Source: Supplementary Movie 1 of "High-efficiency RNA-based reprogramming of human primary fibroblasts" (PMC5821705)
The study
The authors transfect human skin fibroblasts with modified mRNAs encoding reprogramming factors together with miRNA-367/302 mimics, aiming to make induced pluripotent stem cells (iPSCs) without genomic integration, and test the resulting lines for pluripotency, including by directed differentiation.

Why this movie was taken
It is part of the in vitro test of mesoderm potential. Line IN2-1, made from neonatal fibroblast line FN2, was grown as embryoid bodies (cell aggregates) in suspension and taken through a cardiomyocyte protocol with timed BMP4, activin A, bFGF, VEGF and DKK1. The protocol's readout is at about day 14; the exact day of filming is not stated for this movie. Single panel, transmitted-light bright field on a spinning disk microscope; no fluorescent marker, so grey levels show only optical contrast. The printed clock runs from 0 to about 11 s. Scale bar 100 µm. The black side borders are not part of the image.

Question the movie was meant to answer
Do aggregates from this iPSC line show functional behaviour expected of cardiomyocytes over several seconds, and if so, where?

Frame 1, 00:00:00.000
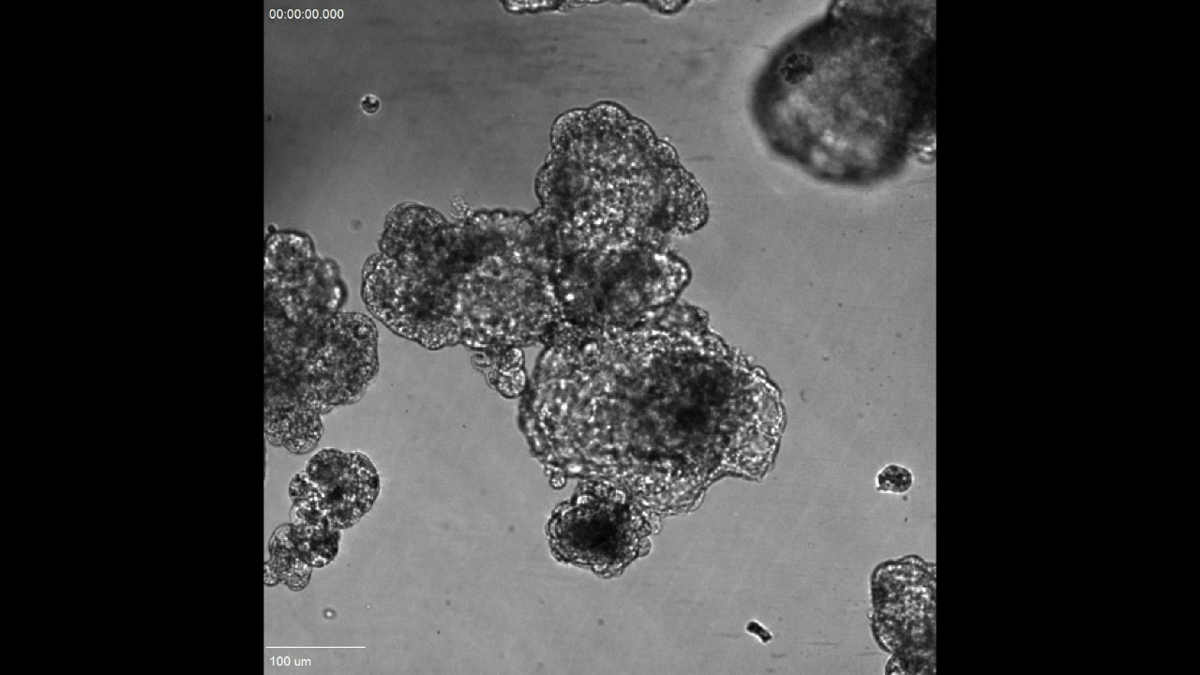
These embryoid bodies are aggregates of iPSC-derived cells that BMP4, activin A, bFGF, VEGF and DKK1 have been pushing toward mesoderm and then, as DKK1 blocks Wnt signalling, toward cardiac fate. In other iPSC cultures, young cardiomyocytes depolarise spontaneously; calcium enters, triggers further release from the sarcoplasmic reticulum, and drives actin-myosin sarcomeres to shorten. Gap junctions spread each impulse, so a coupled patch twitches as a unit and pulls on its non-contractile neighbours. The seconds ahead test for that: repeated, fast shortening and relaxation, centred on particular regions, rather than the one-way drift of floating tissue.

At this moment the tissue is a set of multilobed aggregates. The central one, several hundred micrometres long, looks like several bodies fused at narrow junctions, its rounded lobes still distinct. Its largest lobe has an opaque interior and a more translucent margin, probably because the tissue is thicker there, though densely packed or dying cells would also block light. Small rounded cells and clumps lie loose nearby, probably shed or dead. A large neighbour sits out of the focal plane, so its motion will be harder to read. Neither cardiac identity nor beating can be judged from one still, as bright field shows no sarcomeres or lineage marker here.

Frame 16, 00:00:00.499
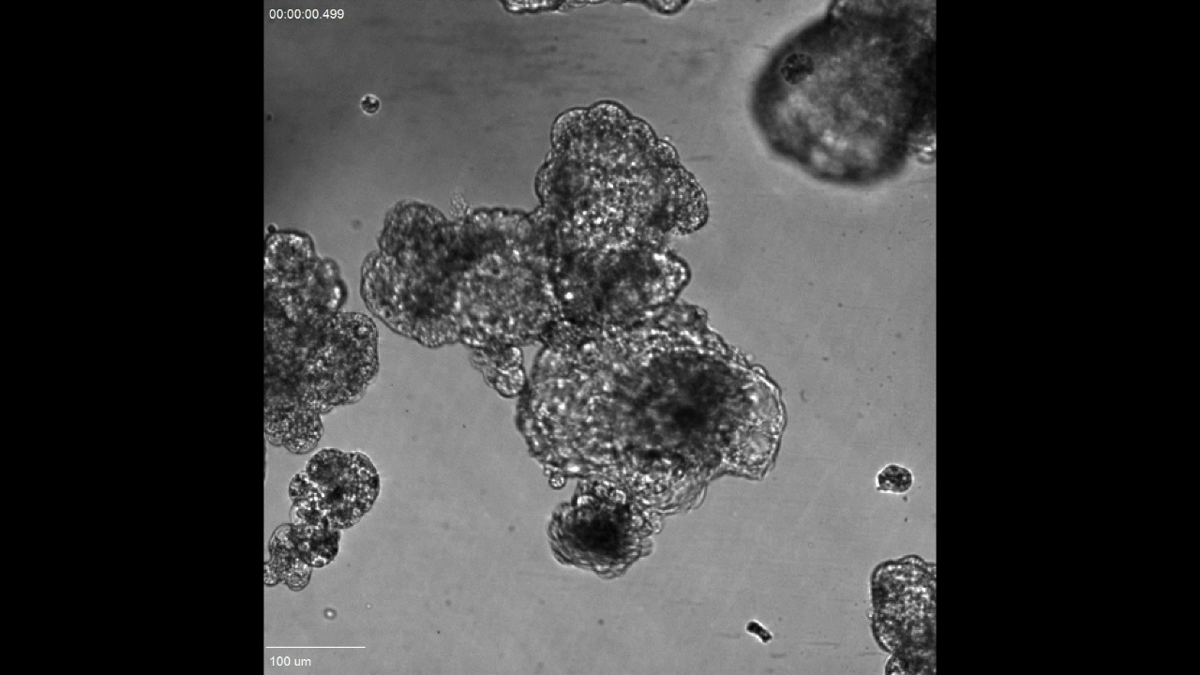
Part of the central aggregate has begun to twitch: it holds still for the first quarter second, then moves within the next, as expected if a coupled patch of cardiomyocytes fired and shortened. The largest lobe shifts slightly at its margin and its interior texture rearranges, while the dark small body attached below it and the side lobe with its clump of loose cells smear into doubled outlines, meaning they moved during the exposure or between blended frames. The displacement is only a few micrometres.

The scalloped upper lobe stays almost sharp, and neighbouring aggregates and free cells do not move, which argues against stage vibration or fluid flow and for force generated within this aggregate. The source is probably in or near the largest lobe, with the attached bodies dragged along, but they could also contract themselves. Relaxation and a repeat are still needed to call this beating.

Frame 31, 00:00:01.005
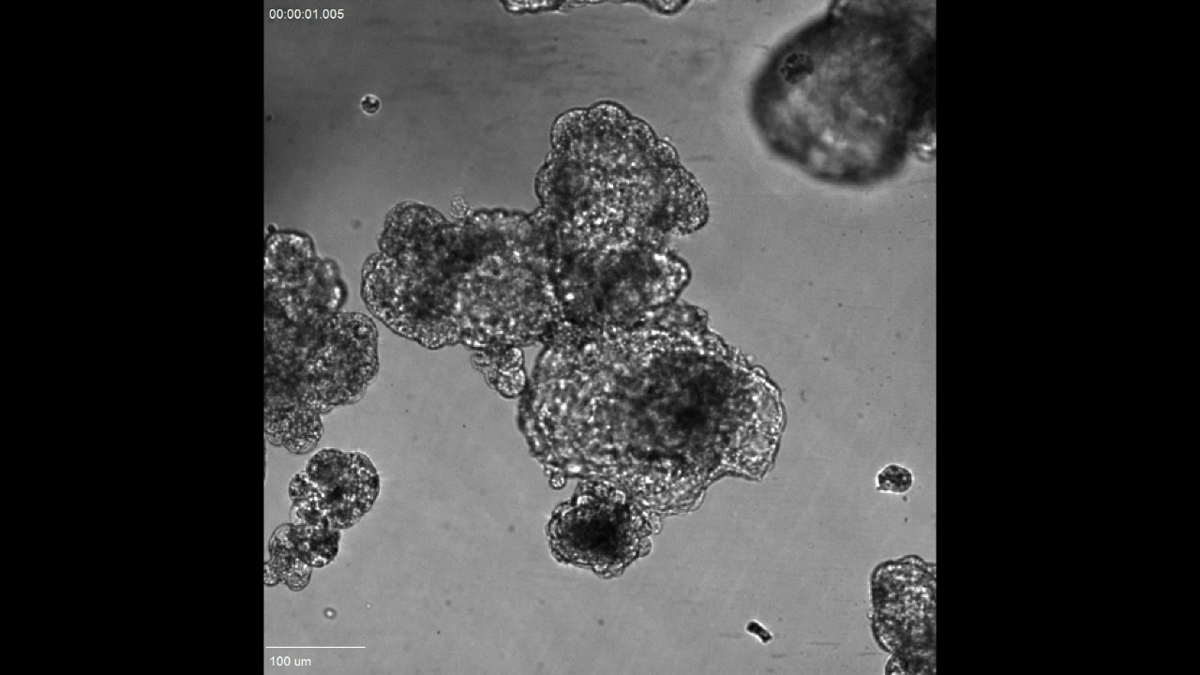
The active patch has contracted fully and relaxed since half a second, so the tissue is almost back where it started. At about three quarters of a second the dark attached body and the side lobe look sharper but lie further from rest than before, by about 3 µm, so that moment was near the peak of shortening. Over the next quarter second they and the largest lobe's interior return, and by one second only about half a micrometre of displacement is left. If these are cardiomyocytes, calcium is probably being pumped back into the sarcoplasmic reticulum and out of the cells, so cross-bridges detach and the elastic tissue recoils.

An excursion out and back within about three quarters of a second argues against drift. The scalloped upper lobe was lifted by only about 1 µm and settles with the rest. In the large out-of-focus neighbour the texture just begins to blur and its margin to advance by about 1 µm, so a second body may be starting to move. A second, similar twitch from this rest would establish rhythm.

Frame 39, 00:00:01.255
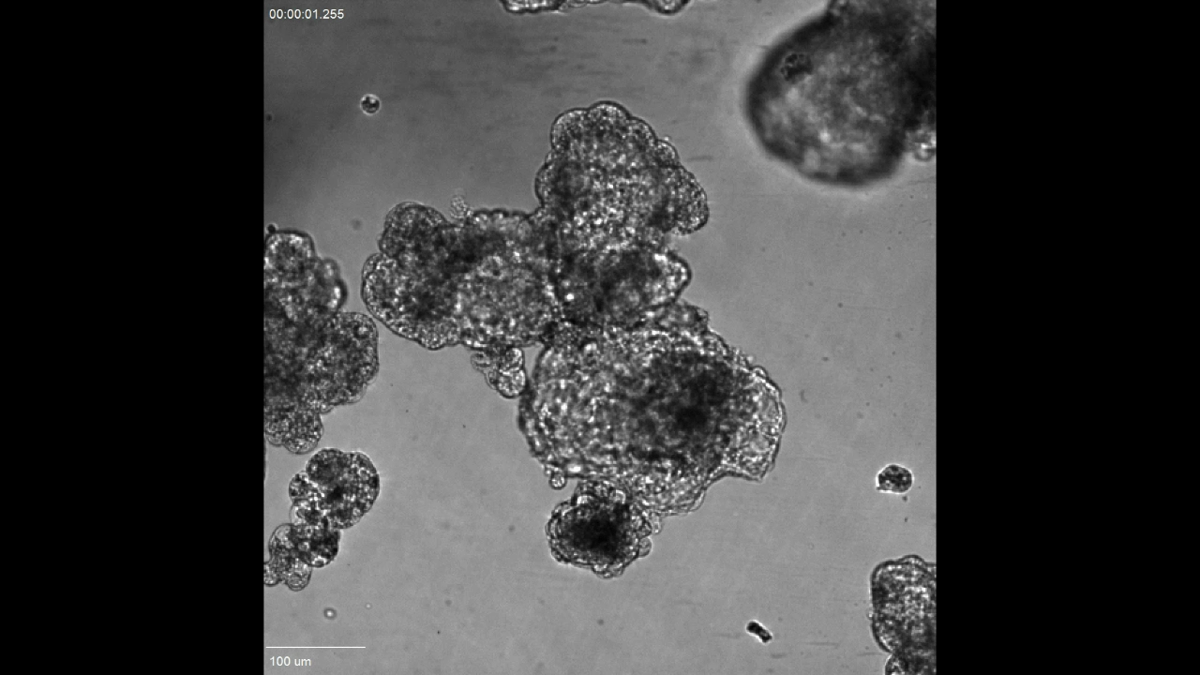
A second, separate aggregate now contracts: the large out-of-focus neighbour, whose margin had only just begun to move at one second, shifts and deforms within a quarter second while the central aggregate settles the last half micrometre from its own twitch. Its margin facing the central aggregate is now about 6 µm out and its interior texture moves in a similar direction by about half as much. The dark clump on its upper surface moves only about 1 µm, so the body seems to change shape as well as position, although defocus makes small strains uncertain.

Loose cells and the other aggregates hold still, which argues against flow or stage movement. Contraction is the likeliest cause: a coupled patch, perhaps partly outside the field, probably shortens and pushes or pulls this margin outward. Starting roughly half a second or more after the central twitch, with no visible tissue bridge, suggests each aggregate has its own pacemaker cells. Recoil of this body, and a second beat in either one, are still to be seen.

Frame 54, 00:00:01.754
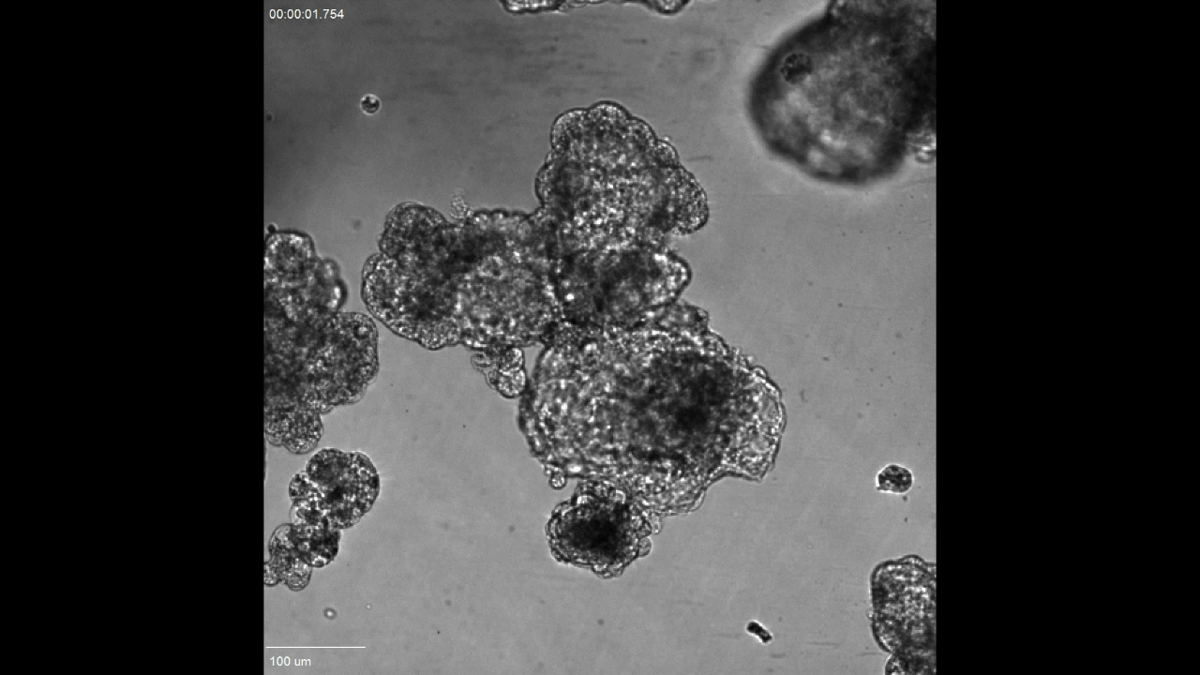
The out-of-focus aggregate now reverses its movement, as expected if its contractile patch is relaxing and the stretched tissue is recoiling. Its margin facing the central aggregate creeps out to about 7 µm by 1.5 s, then withdraws by roughly 4 µm in the next quarter second, undoing over half of the advance. The interior follows by about 2 µm and the dark clump on the upper surface by about 1 µm, so the parts return by unequal amounts. That favours internal deformation over drift, though defocus could exaggerate the texture change.

The slowing before the reversal probably marks peak shortening, when cross-bridges still hold tension and calcium is starting to fall. Which stroke is active remains uncertain: a patch pulling inward could also cause this retreat, with the earlier advance being its release.

The central aggregate stays quiet, more than a second after its twitch, so any rhythm there is slow or irregular. Neither aggregate has yet repeated its movement.

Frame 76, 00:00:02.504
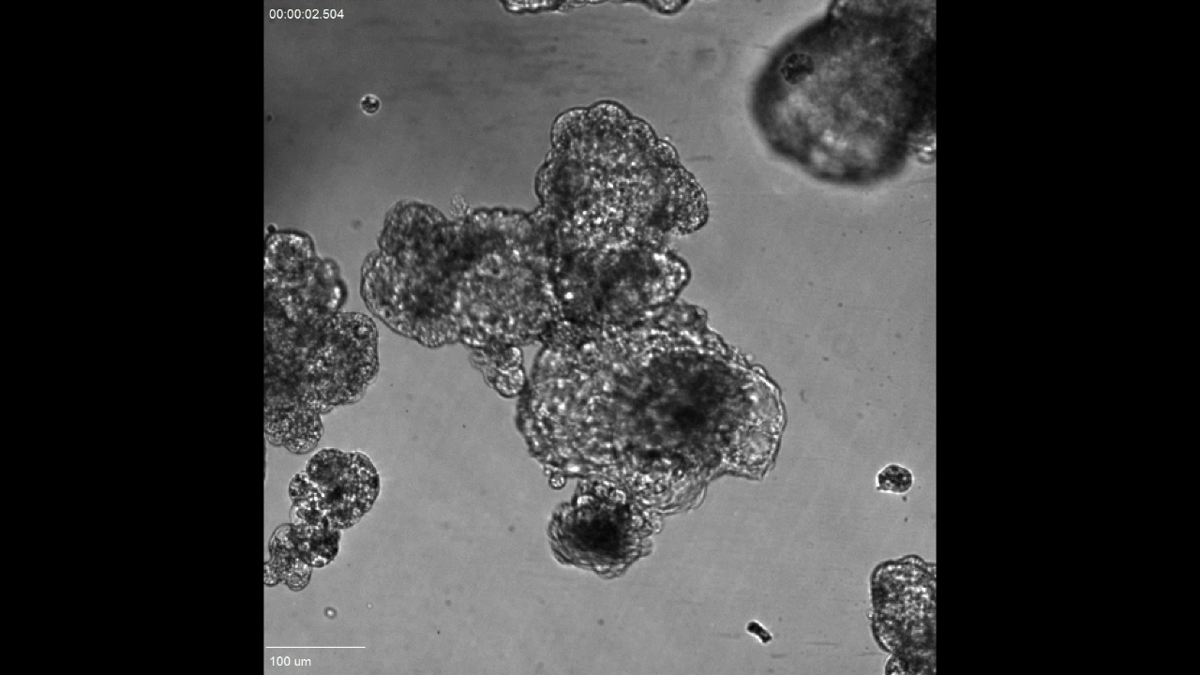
The central aggregate fires again, giving the repeat that a single twitch lacked. It stays at rest through about 2.25 s, then within a quarter second the side lobe, its loose cell clump and the dark attached body smear into doubled outlines, while the largest lobe's lower margin blurs and its texture shifts. The same parts moved in the first twitch, and the scalloped upper lobe again stays nearly sharp, so the same coupled patch is probably being re-excited. The roughly 2 s interval suggests a slow spontaneous pacemaker, near 30 beats per minute, although one interval cannot show regularity. All parts move within one sampled step, so the site of origin remains unresolved.

The out-of-focus aggregate withdraws a little further by about 2 s, then stays still as the central one fires. The two therefore still appear to be paced separately. Repeated, localised twitching favours cardiomyocytes, but bright field alone cannot confirm their identity.

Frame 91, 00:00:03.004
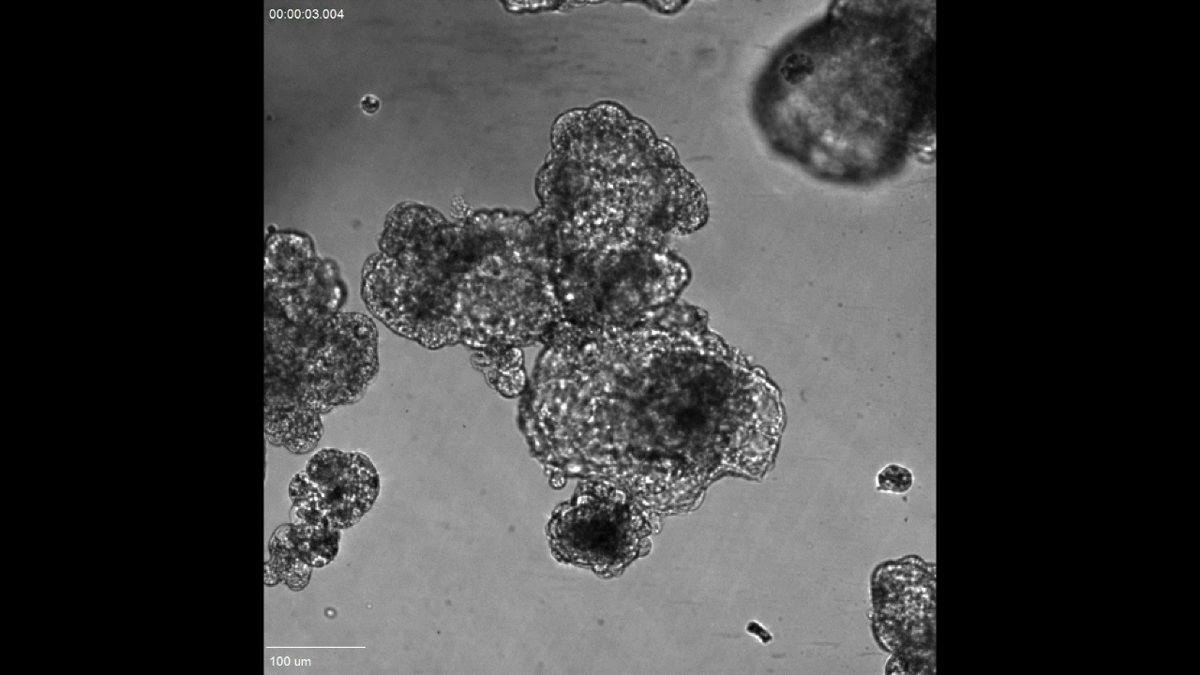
The central aggregate's coupled patch has passed the peak of its second contraction and largely relaxed, on the same schedule as its first. The dark attached body and the side lobe are sharper by 2.75 s but displaced furthest, by about 3 µm. By 3.0 s they have recoiled to within about half a micrometre of rest. Matching excursions in two twitches fit a stereotyped calcium transient, with release followed by reuptake and export, better than random jostling.

The largest lobe deforms rather than sliding as a whole. Its dark interior returns by about 2 µm toward the margin away from the side lobe, while that margin swings back by a similar amount mostly along its own edge. Tissue between them was squeezed at the peak and has now re-expanded, which keeps this lobe the likeliest source.

The scalloped lobe only rises and falls by about 1 µm without changing shape, so it is probably carried along, non-contractile or weakly coupled. The out-of-focus aggregate stays quiet, about 1.75 s after its own movement, so its rhythm remains untested.

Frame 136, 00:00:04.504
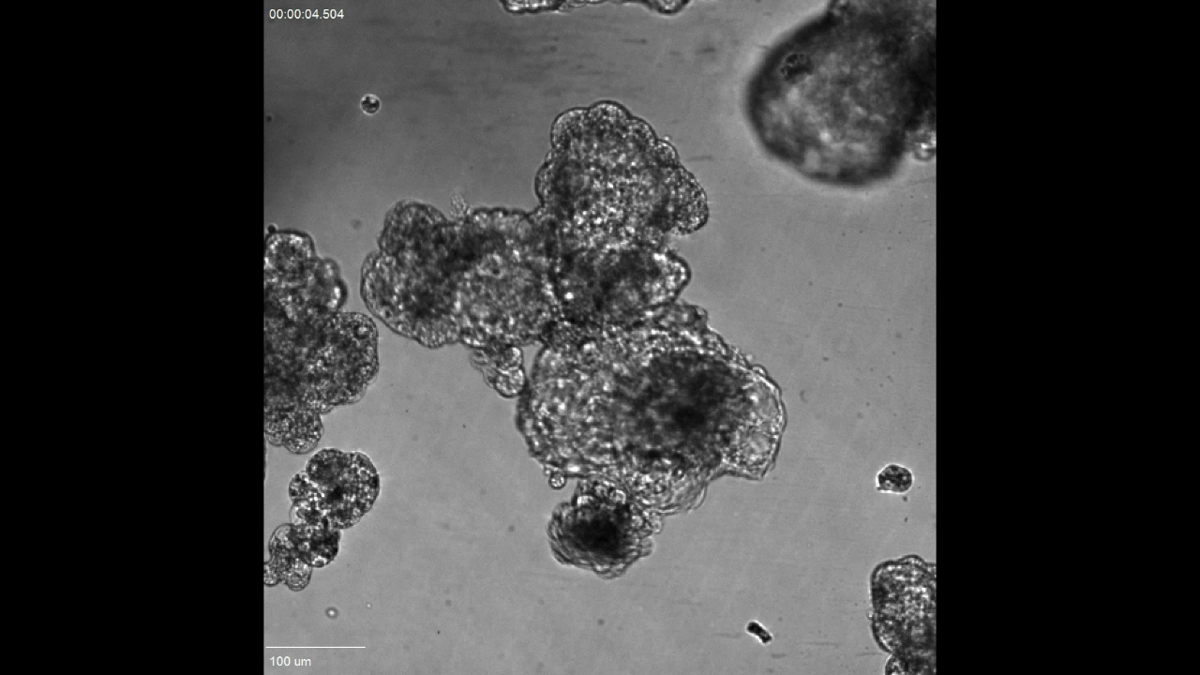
The central aggregate's coupled patch fires a third time, and its roughly 2 s spacing now holds across two intervals, as expected of a steady spontaneous pacemaker. After staying near rest through 4.25 s, the side lobe, its cell clump and the dark attached body smear again within a quarter second, while the largest lobe's dark interior shifts by 1-2 µm. The scalloped lobe stays sharp, so recruitment is reproducible.

The out-of-focus aggregate supplies its missing repeat: after a trace of movement at 4.25 s, its margin advances about 5 µm toward the central aggregate, and the dark clump again shifts by about 1 µm. Loose cells stay still, which argues against a shared jolt. Its interval is about 3.25 s, against 2 s for the central aggregate, so the coincidence is probably two independent pacemakers drifting into step; a shared trigger is less likely but not excluded. Rhythmic, localised contraction in two aggregates strengthens the case for cardiomyocytes.

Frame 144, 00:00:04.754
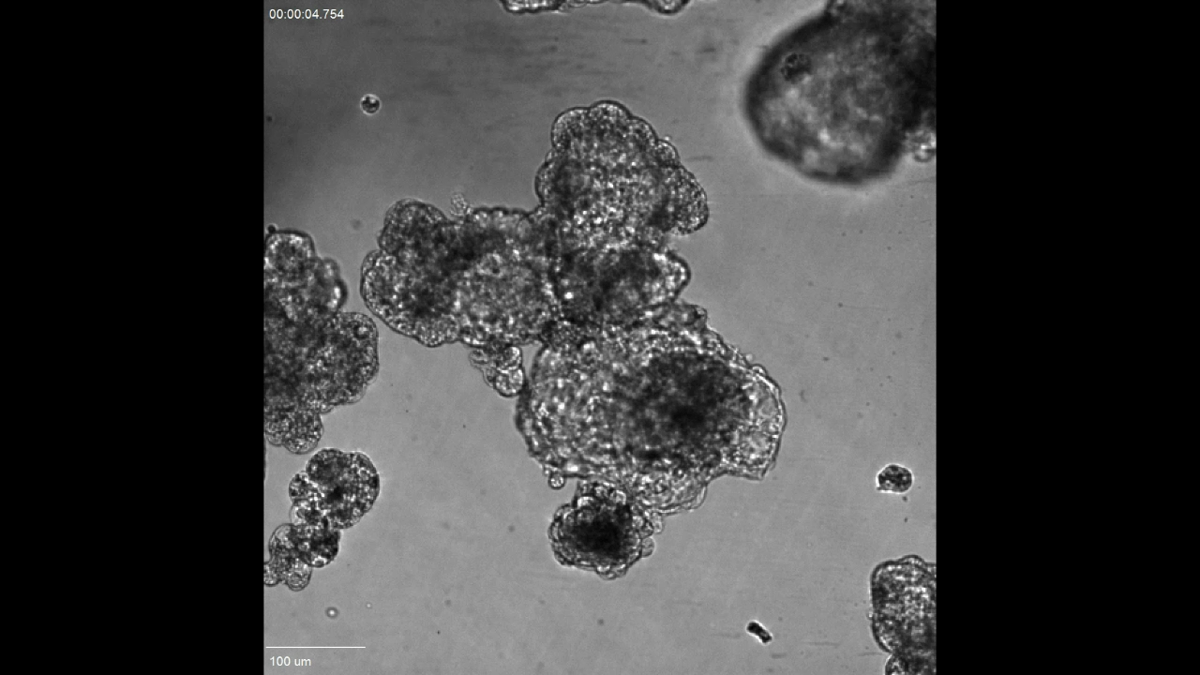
Both aggregates are now close to peak shortening. In the central one, the dark attached body, the side lobe and its cell clump have gone from doubled outlines to sharp ones because they have slowed at the end of their travel: the free ends of the side lobe and attached body lie about 3 µm from rest, further than a quarter second ago. The attached body has turned by about 2.4° and the side, middle and scalloped lobes by about 0.6° together, none of them measurably changing size, so they are probably swung passively. Shrinkage of roughly 4-5% in area appears instead inside the largest lobe, between its dark interior and its translucent far margin and in the bulge below, while that margin is stretched by about 4%. The shortening sarcomeres are probably there, although out-of-plane movement could mimic some of this strain.

The out-of-focus aggregate's facing margin has moved out by another 2 µm, to about 7 µm, and its interior by half as much, the same advance as in its first cycle. How each body recoils will show whether their contractions differ in length.

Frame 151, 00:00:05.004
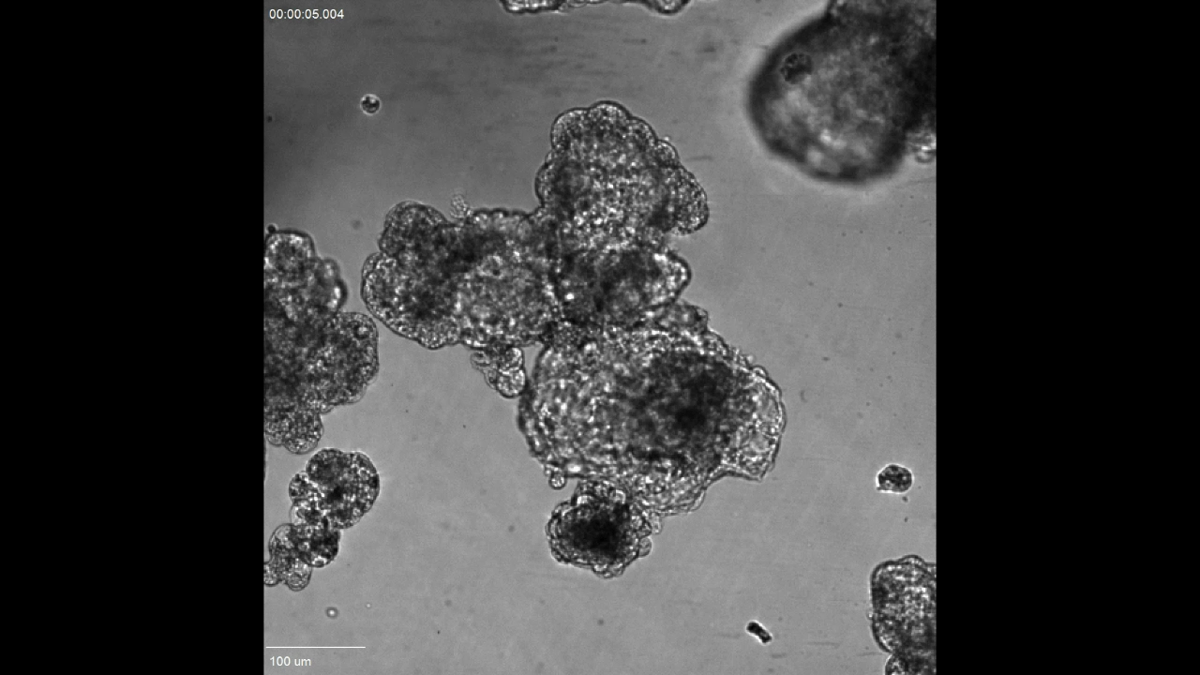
Both aggregates are now relaxing over the same quarter second, but at different speeds. The out-of-focus aggregate's facing margin withdraws by roughly 3.5 µm and is still about 4 µm out. Its interior follows by half as much and the dark clump by under 1 µm. This unequal return again suggests elastic recoil of strained tissue as cross-bridges release, although defocus limits strain estimates.

The central aggregate has already recovered about four fifths of its displacement. Its side lobe and cell clump swing back by 2-2.5 µm, the attached body turns back the opposite way, and the dark interior moves about 2 µm toward the lobe's far margin, which itself swings back by about 2 µm. The squeezed zone between interior and margin has re-expanded. Such opposed movements favour internal strain over drift. With both firing nearly together, the slower return of the out-of-focus body suggests slower calcium removal there or a more viscous, larger load. The scalloped lobe settles by about 1 µm with the lobes beside it.

